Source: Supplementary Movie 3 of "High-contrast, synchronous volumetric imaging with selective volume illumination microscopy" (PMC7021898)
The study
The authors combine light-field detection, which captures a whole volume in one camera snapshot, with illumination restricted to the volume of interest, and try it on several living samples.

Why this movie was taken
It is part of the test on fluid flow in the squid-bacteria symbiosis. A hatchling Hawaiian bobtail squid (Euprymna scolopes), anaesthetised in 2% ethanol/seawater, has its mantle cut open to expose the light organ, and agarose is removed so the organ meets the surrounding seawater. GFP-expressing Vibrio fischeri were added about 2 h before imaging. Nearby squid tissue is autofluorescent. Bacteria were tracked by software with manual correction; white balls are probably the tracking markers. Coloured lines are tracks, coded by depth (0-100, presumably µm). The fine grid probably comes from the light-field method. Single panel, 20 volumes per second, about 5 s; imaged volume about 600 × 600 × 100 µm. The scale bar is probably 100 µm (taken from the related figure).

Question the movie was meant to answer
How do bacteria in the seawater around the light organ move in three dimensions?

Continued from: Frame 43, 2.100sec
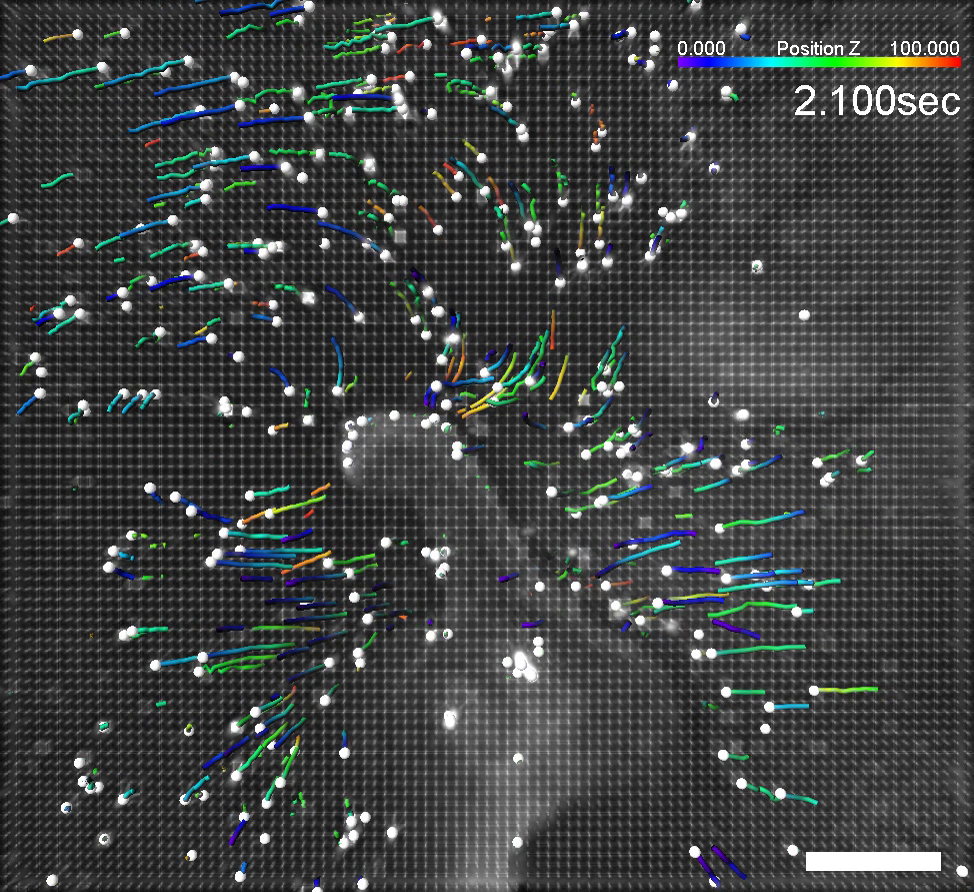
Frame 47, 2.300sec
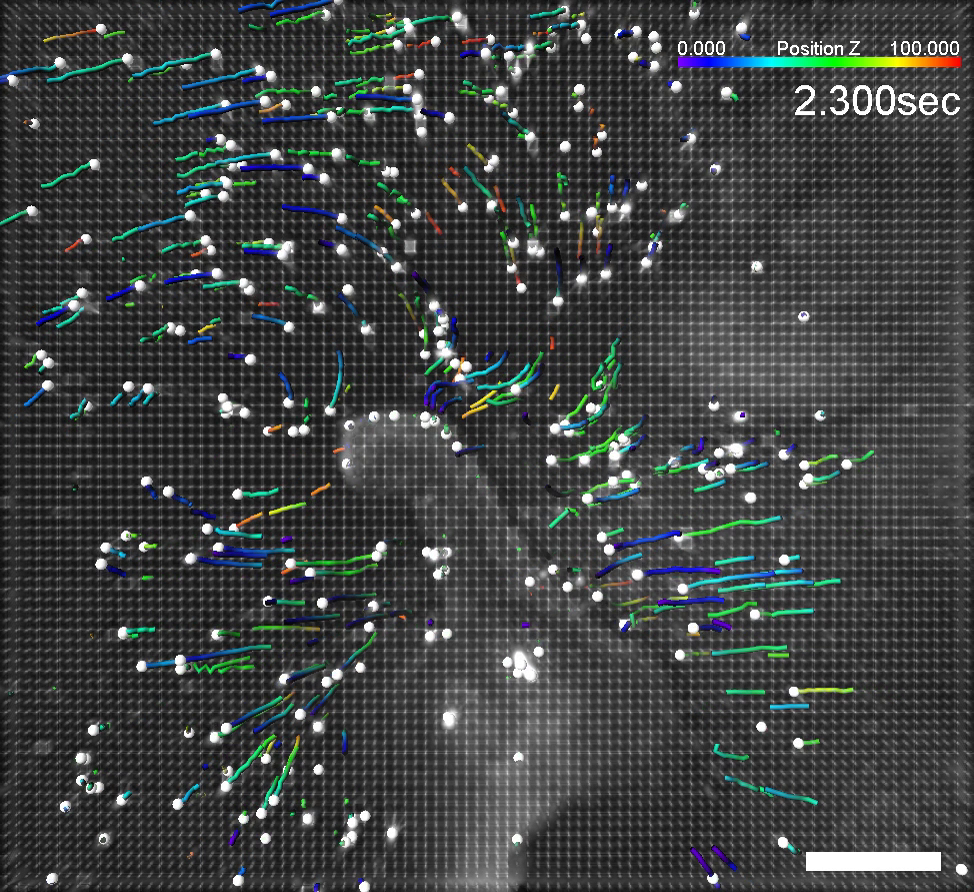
Part of the outflow is now visibly curling back into the eddy, so the appendage's current probably divides on the concave side. At the tipward edge of the outflow, low-lying bacteria whose tracks run out from the tissue now drift outward and away from the base, at only about 40 µm/s. Closer to the base, neighbouring cells continue outward, at up to about 85 µm/s. That split would return some bacteria to the appendage and carry others off. The nested arcs persist, at about 80 µm/s nearer the tip and 40-50 µm/s nearer the centre.

Just beyond the tip, returning cells descend at about 75 µm/s into the region also reached by inflow bending round from the convex side, and markers there become more crowded. Recirculated and newly drawn water probably merge here before passing the tip, although overlap in depth could exaggerate the crowding. Inflow to the convex flank continues at about 75-145 µm/s. The bright cluster over the organ body stays fixed, and nothing yet demonstrates capture.

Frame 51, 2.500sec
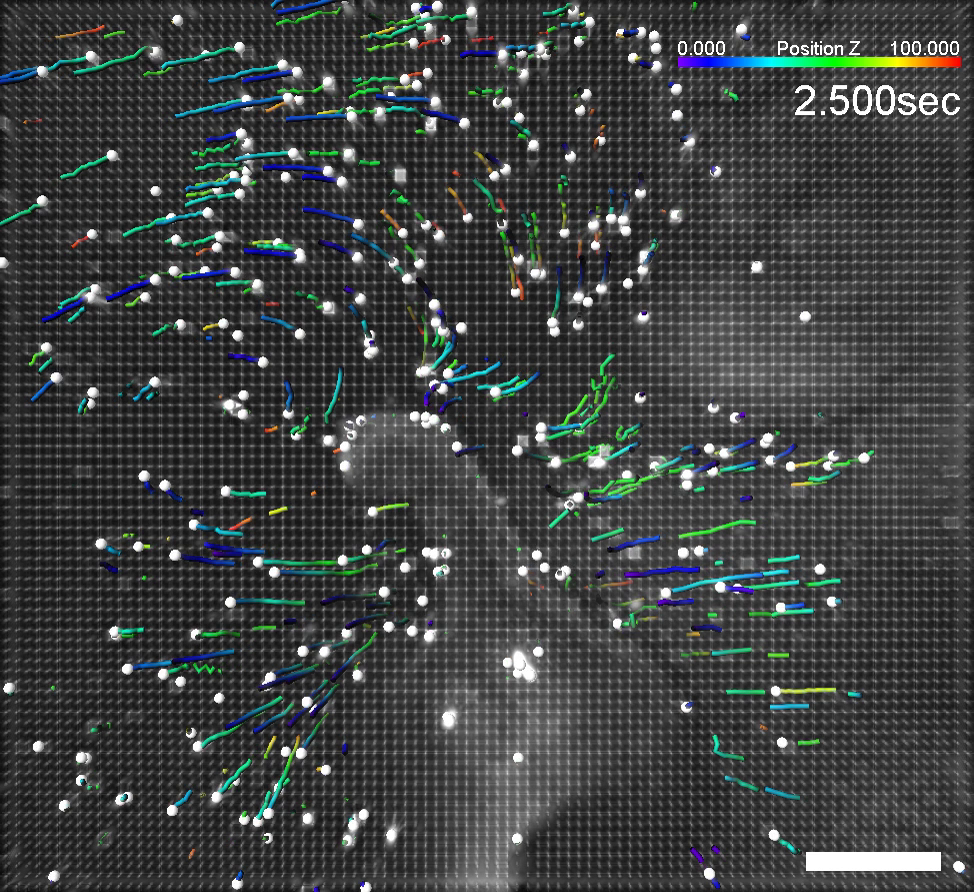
Cilia-driven water appears to flush the pocket right up to the concave face of the appendage. A bacterium high in the volume first appears beside the shaft, just below the tip, and heads straight out into the outflow at about 170-190 µm/s, among the fastest seen. It may have crossed over the narrow neck: inflow on the convex side approaches the same level at about 125 µm/s. No cell is followed across, though, so it could instead have risen from within the pocket.

Farther down, mid-depth bacteria leave in file along nearly the same two paths, at about 115-130 µm/s, with later cells following earlier ones. That is what a steady current would do, and it is hard to explain by independent swimming. The small cluster beside the shaft, close to where these paths begin, stays where it is. Because it moved with the tissue when the organ jerked, it consists of attached cells or autofluorescent tissue rather than cells floating in very slow water. The wider circulation is unchanged.

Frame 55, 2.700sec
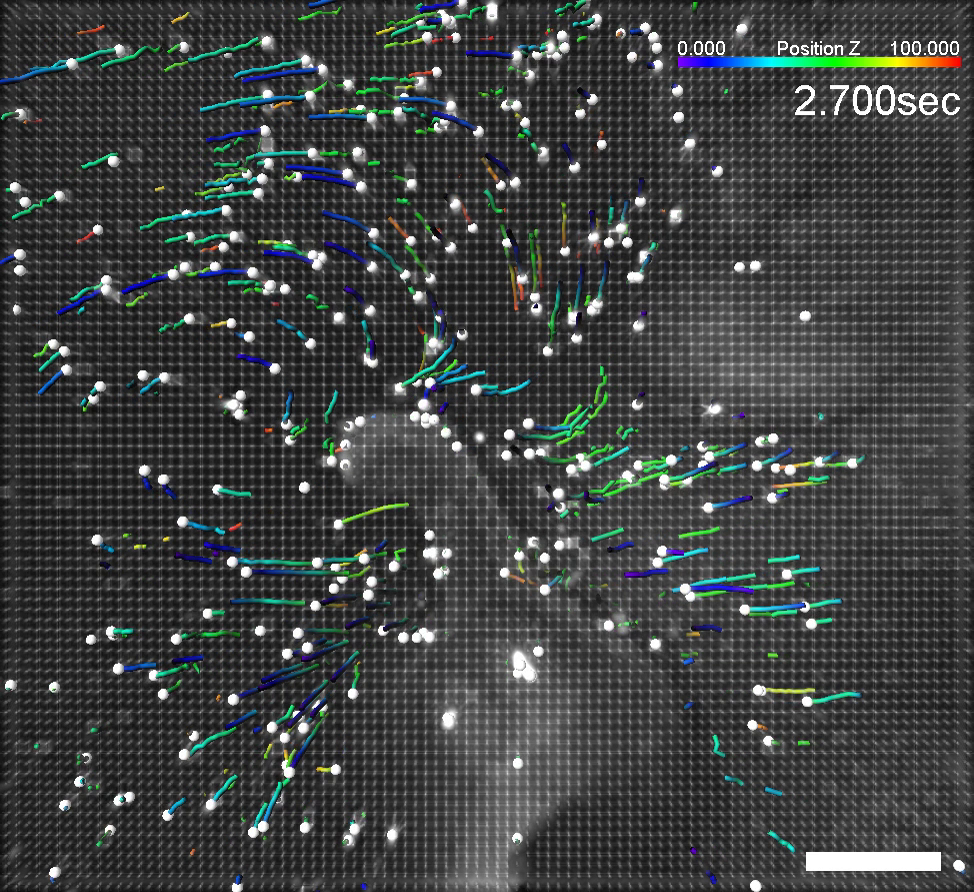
Water drawn in from beyond the tip probably feeds two routes to the appendage. On its convex side, mid-depth bacteria leave curved tracks that first run toward the base and then turn in toward the neck, at about 65-105 µm/s. Nearer the tip, another cell passes just outside the blunt end toward the concave side at about 110 µm/s. The inflow thus seems to be one converging stream that divides at the appendage, rather than two separate currents.

A very high-lying bacterium enters over the shaft from the convex flank, probably slowing from roughly 90 to 35 µm/s. Drag near the epithelium would explain this, but a move in depth or brief contact could too. Water may therefore pass the shaft at more than one depth, though this cell has not crossed.

The fast bacterium leaving the concave face continues outward, slowing to about 135 µm/s, as expected where the outflow spreads. Markers and unmarked spots again crowd the convex flank, which is still not evidence of capture.

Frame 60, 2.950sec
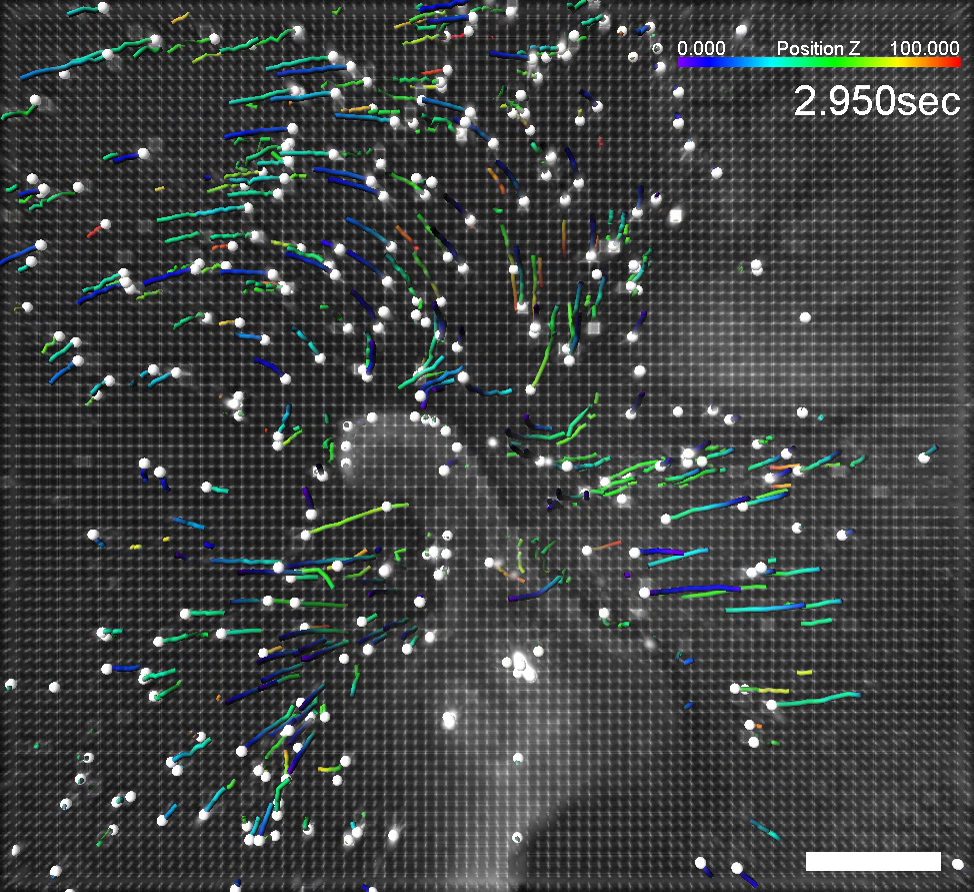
Water from the convex side probably passes beneath the appendage's shaft as well as round its tip, taking low Z as the underside. A low-lying bacterium moves about 25 µm from the convex edge to mid-shaft, at roughly 100-135 µm/s, and its track shifts to lower Z on the way. This is the clearest shaft-level passage so far, but its marker drops out before the cell reaches the concave side. The very high-lying bacterium over the shaft keeps moving the same way at about 50 µm/s, so its earlier slowing was not a stop; drag or a change in depth fits better than capture.

At the tip, a mid-depth cell heads in from beyond at about 125 µm/s. A very low-lying one moves baseward past the concave margin at about 85 µm/s, toward the outflow. The bacterium that shot from the concave face slows further, to about 105 µm/s. The flank crowding has thinned again, so it still offers no evidence of accumulation.

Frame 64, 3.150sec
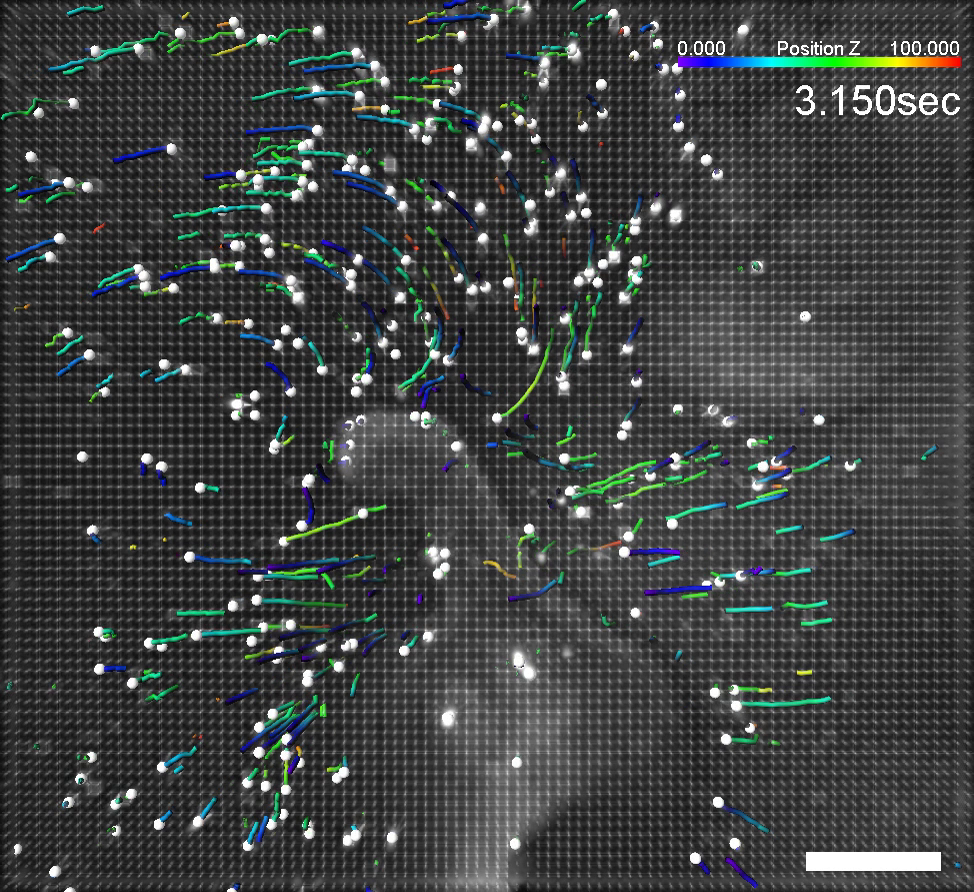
Water leaving the concave side has to be replaced, so the appendage draws it in on the convex side from several angles. Beyond the blunt end, a bacterium in the upper half of the volume runs baseward, then bends toward the tip, averaging about 150 µm/s. Level with the shaft, another approaches at about 130 µm/s. Nearer the base, a low-lying cell moves obliquely tipward as it closes on the flank, at roughly 120-150 µm/s. Convergence from both ends of the flank suggests that the pull acts along much of the appendage, not only at its tip.

In the last 0.05 s the inflow level with the shaft almost stops, and the concave outflow halves, as when the organ jerked about 2 s earlier.

On the concave side, the very low-lying cell that passed the tip slows to about 50 µm/s as its path begins to bend outward, an entry into the outflow that is almost complete. The bacterium that left the concave face fast slows again, to about 80 µm/s, and a second cell follows its path, again favouring carriage by water. The two shaft-level cells can no longer be followed reliably, so neither crossing is confirmed.

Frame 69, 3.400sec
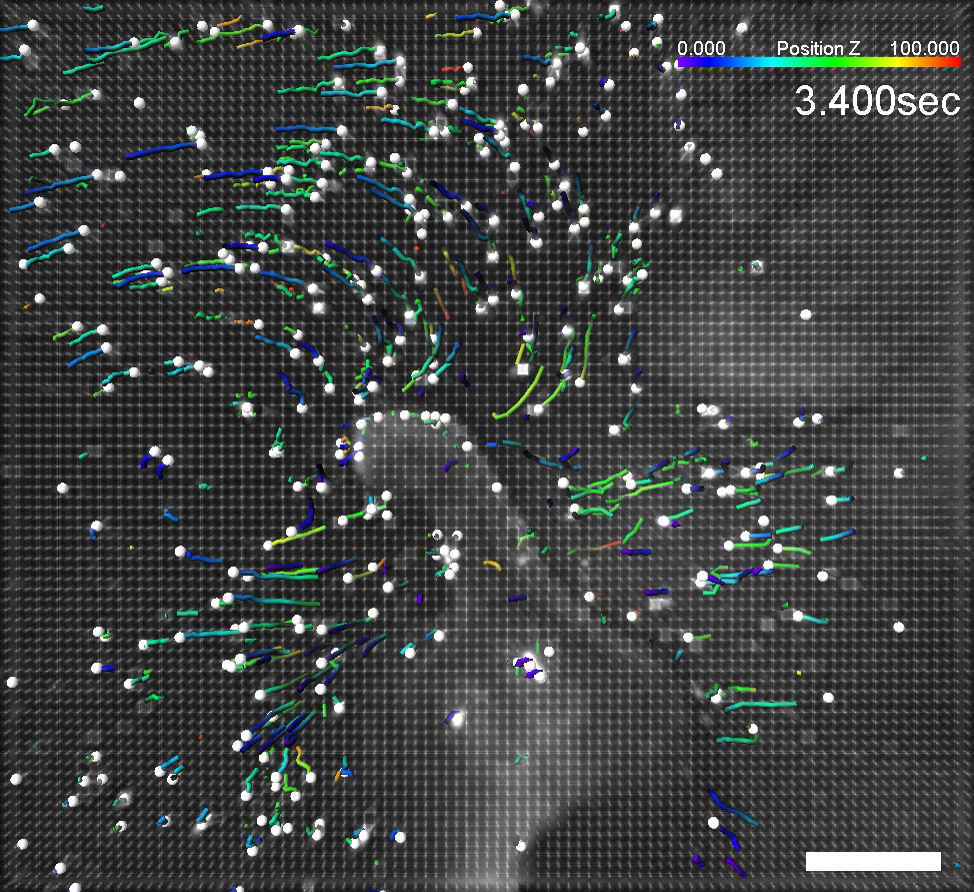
A second jerk interrupts the current, about 2.2 s after the first. Between 3.15 and 3.25 s, bacteria approaching the convex side level with the shaft stop or briefly back away, and the concave outflow falls to about 30-45 µm/s. By 3.25 s the tip has swung about 12 µm toward the convex side and the organ body about 7 µm, with neighbouring tissue again shifting in a different direction. Inflow is back at 100-130 µm/s within about 0.1 s. The repetition and the movement of both tissues favour a body contraction, perhaps of the mantle or a heart, over a failure of the cilia. Viscosity dominates at this size and speed (PMC9632347), so bacteria stop and restart with the water instead of coasting.

The bacterium that left the concave face quickly averages only about 45-50 µm/s, partly because of this pause. The return stream is little affected, and two low-lying returning cells turn baseward just off the tip's concave shoulder, at about 55-65 µm/s.

On the convex shoulder, a high-lying bacterium vanishes beside the tissue, and another bends in along a similar path at about 120 µm/s. That disappearance need not mean capture. More markers appear in the pocket and around the tip, but they lack clear incoming tracks, so recruitment is still not shown.

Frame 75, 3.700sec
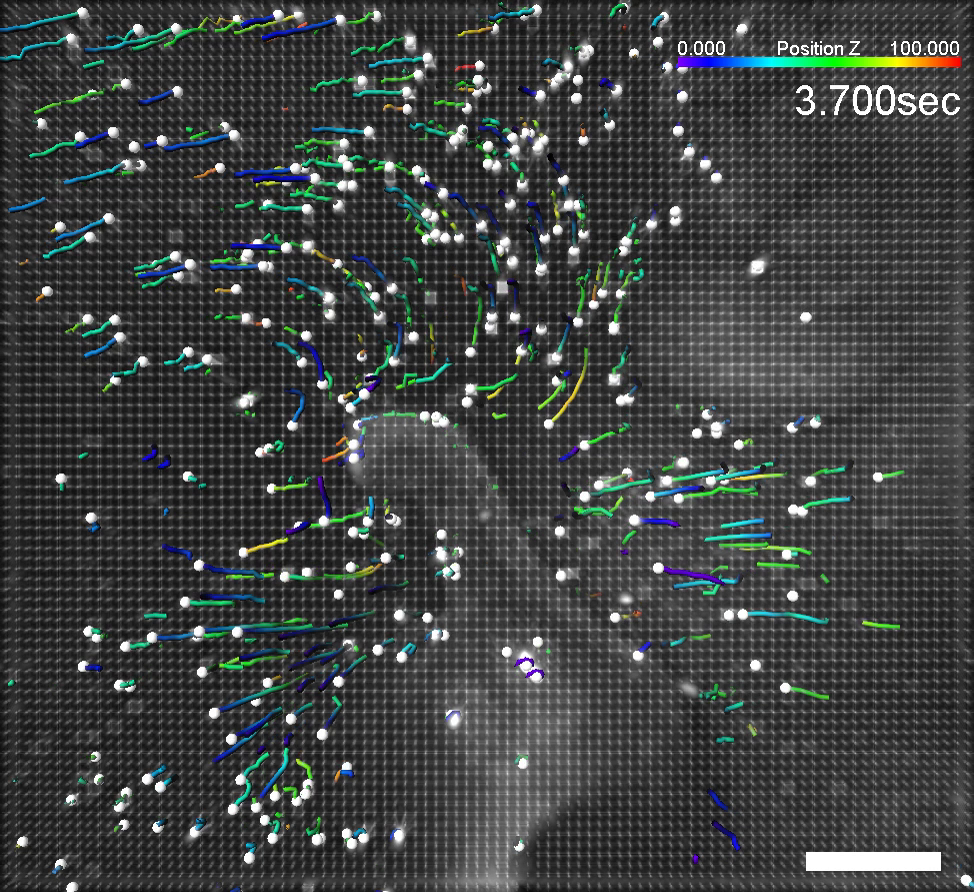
The appendage's current continues to carry water round the blunt end, and the paths bend most sharply close to the tissue. Just beyond the tip, mid-depth tracks that had pointed at the epithelium now turn to run alongside it, toward the concave side. Farther along the concave margin, a low-lying bacterium travels baseward at about 85 µm/s, matching the route, depth and speed of an earlier cell there, as expected of steady flow.

On the convex shoulder, a bacterium curves in at about 120 µm/s while its track shifts from mid-depth to higher Z. Water may be displaced in depth as it meets the rounded tip, although depth-estimation error near tissue is possible.

A track now outlines part of the tip's margin, where markers have repeatedly flickered. It more likely links edge detections than follows a gliding cell. Inflow to the convex flank continues at about 70-135 µm/s, and capture remains undemonstrated.

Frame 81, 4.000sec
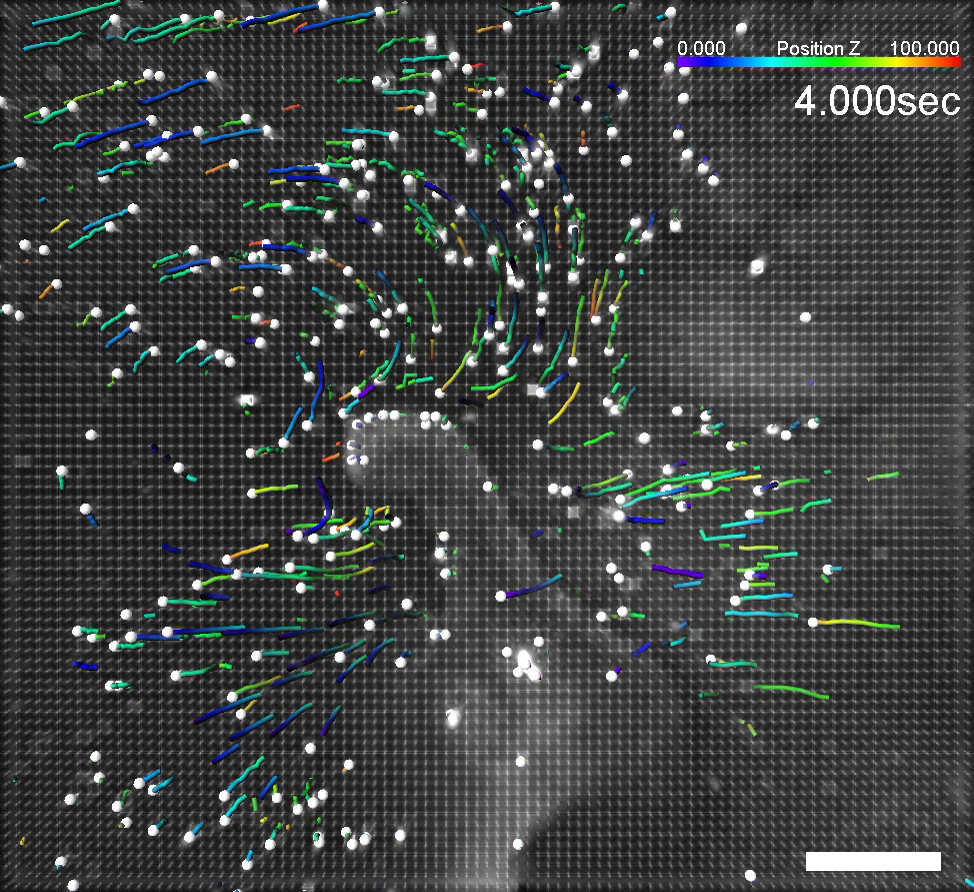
Water from the convex side now looks more likely to pass beneath the appendage's shaft. One bacterium is carried about 45 µm, from the convex edge to mid-shaft, at roughly 150 µm/s, while its track descends from mid-volume to very low Z. It follows the route of an earlier, slower low-lying cell, as expected if the tissue diverts steady inflow under itself, although it too has yet to reach the concave side.

Round the tip, single cells now show the turn. In the upper half of the volume, one that was heading baseward swings toward the concave side just beyond the epithelium, at about 125 µm/s. Off the concave shoulder, a low-lying returning cell reverses its sideways motion, from toward the tissue to baseward and outward, at about 105 µm/s. Such smooth turns fit the streamlines of a cilia-driven eddy.

The track along the tip's margin has vanished while markers there come and go, supporting edge detections over gliding or attached cells.

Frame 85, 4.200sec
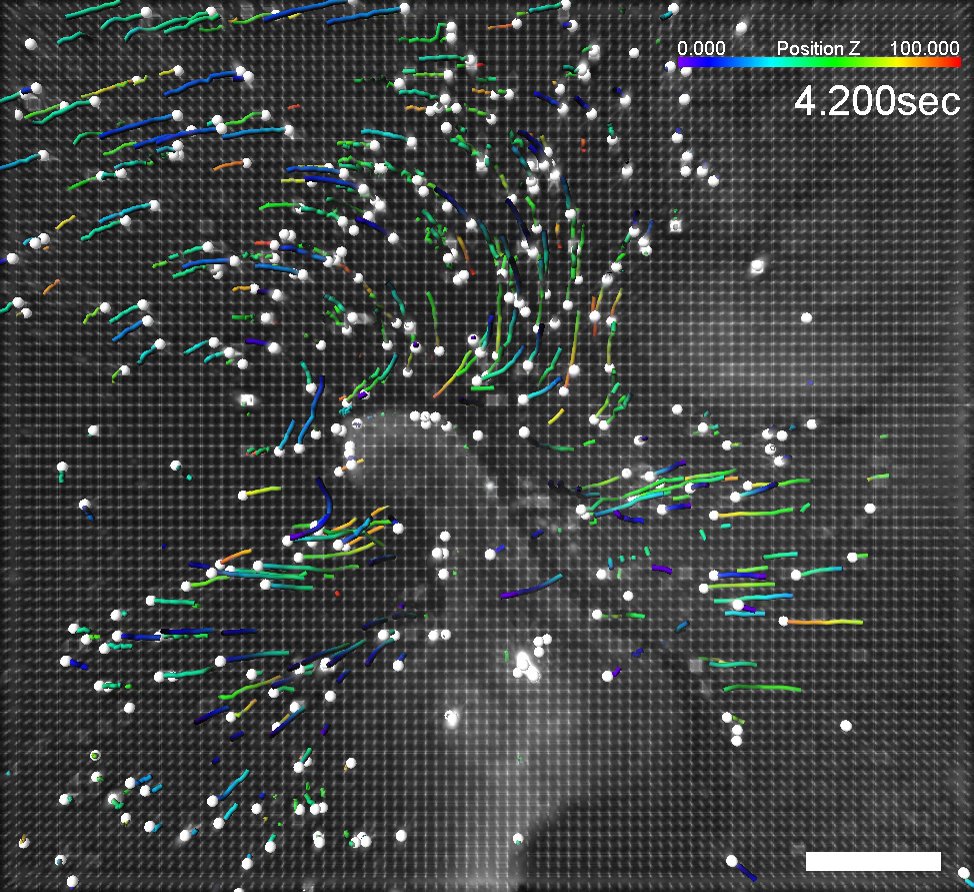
The appendage probably splits the oncoming water in depth, some rising over the blunt end and some dipping beneath the shaft. At the tip, a mid-depth bacterium's track climbs to high Z as it reaches the epithelium, repeating an earlier path; it is then lost, so depth error near tissue remains possible. Below it, a mid-depth cell bends toward the concave side at about 100 µm/s.

The bacterium that dipped under the shaft is lost at mid-shaft, much like its predecessor. Light blocked by tissue, or descent out of the imaged volume, would explain both losses without capture. On the concave side, low-lying outflow tracks begin beside the shaft at a similar level, which fits an exit there, though no cell links the two.

Off the concave shoulder, two returning cells move baseward at about 85 and 40 µm/s. Convex inflow stays at about 110-150 µm/s and the return stream near 100 µm/s, so the cilia's drive appears steady.

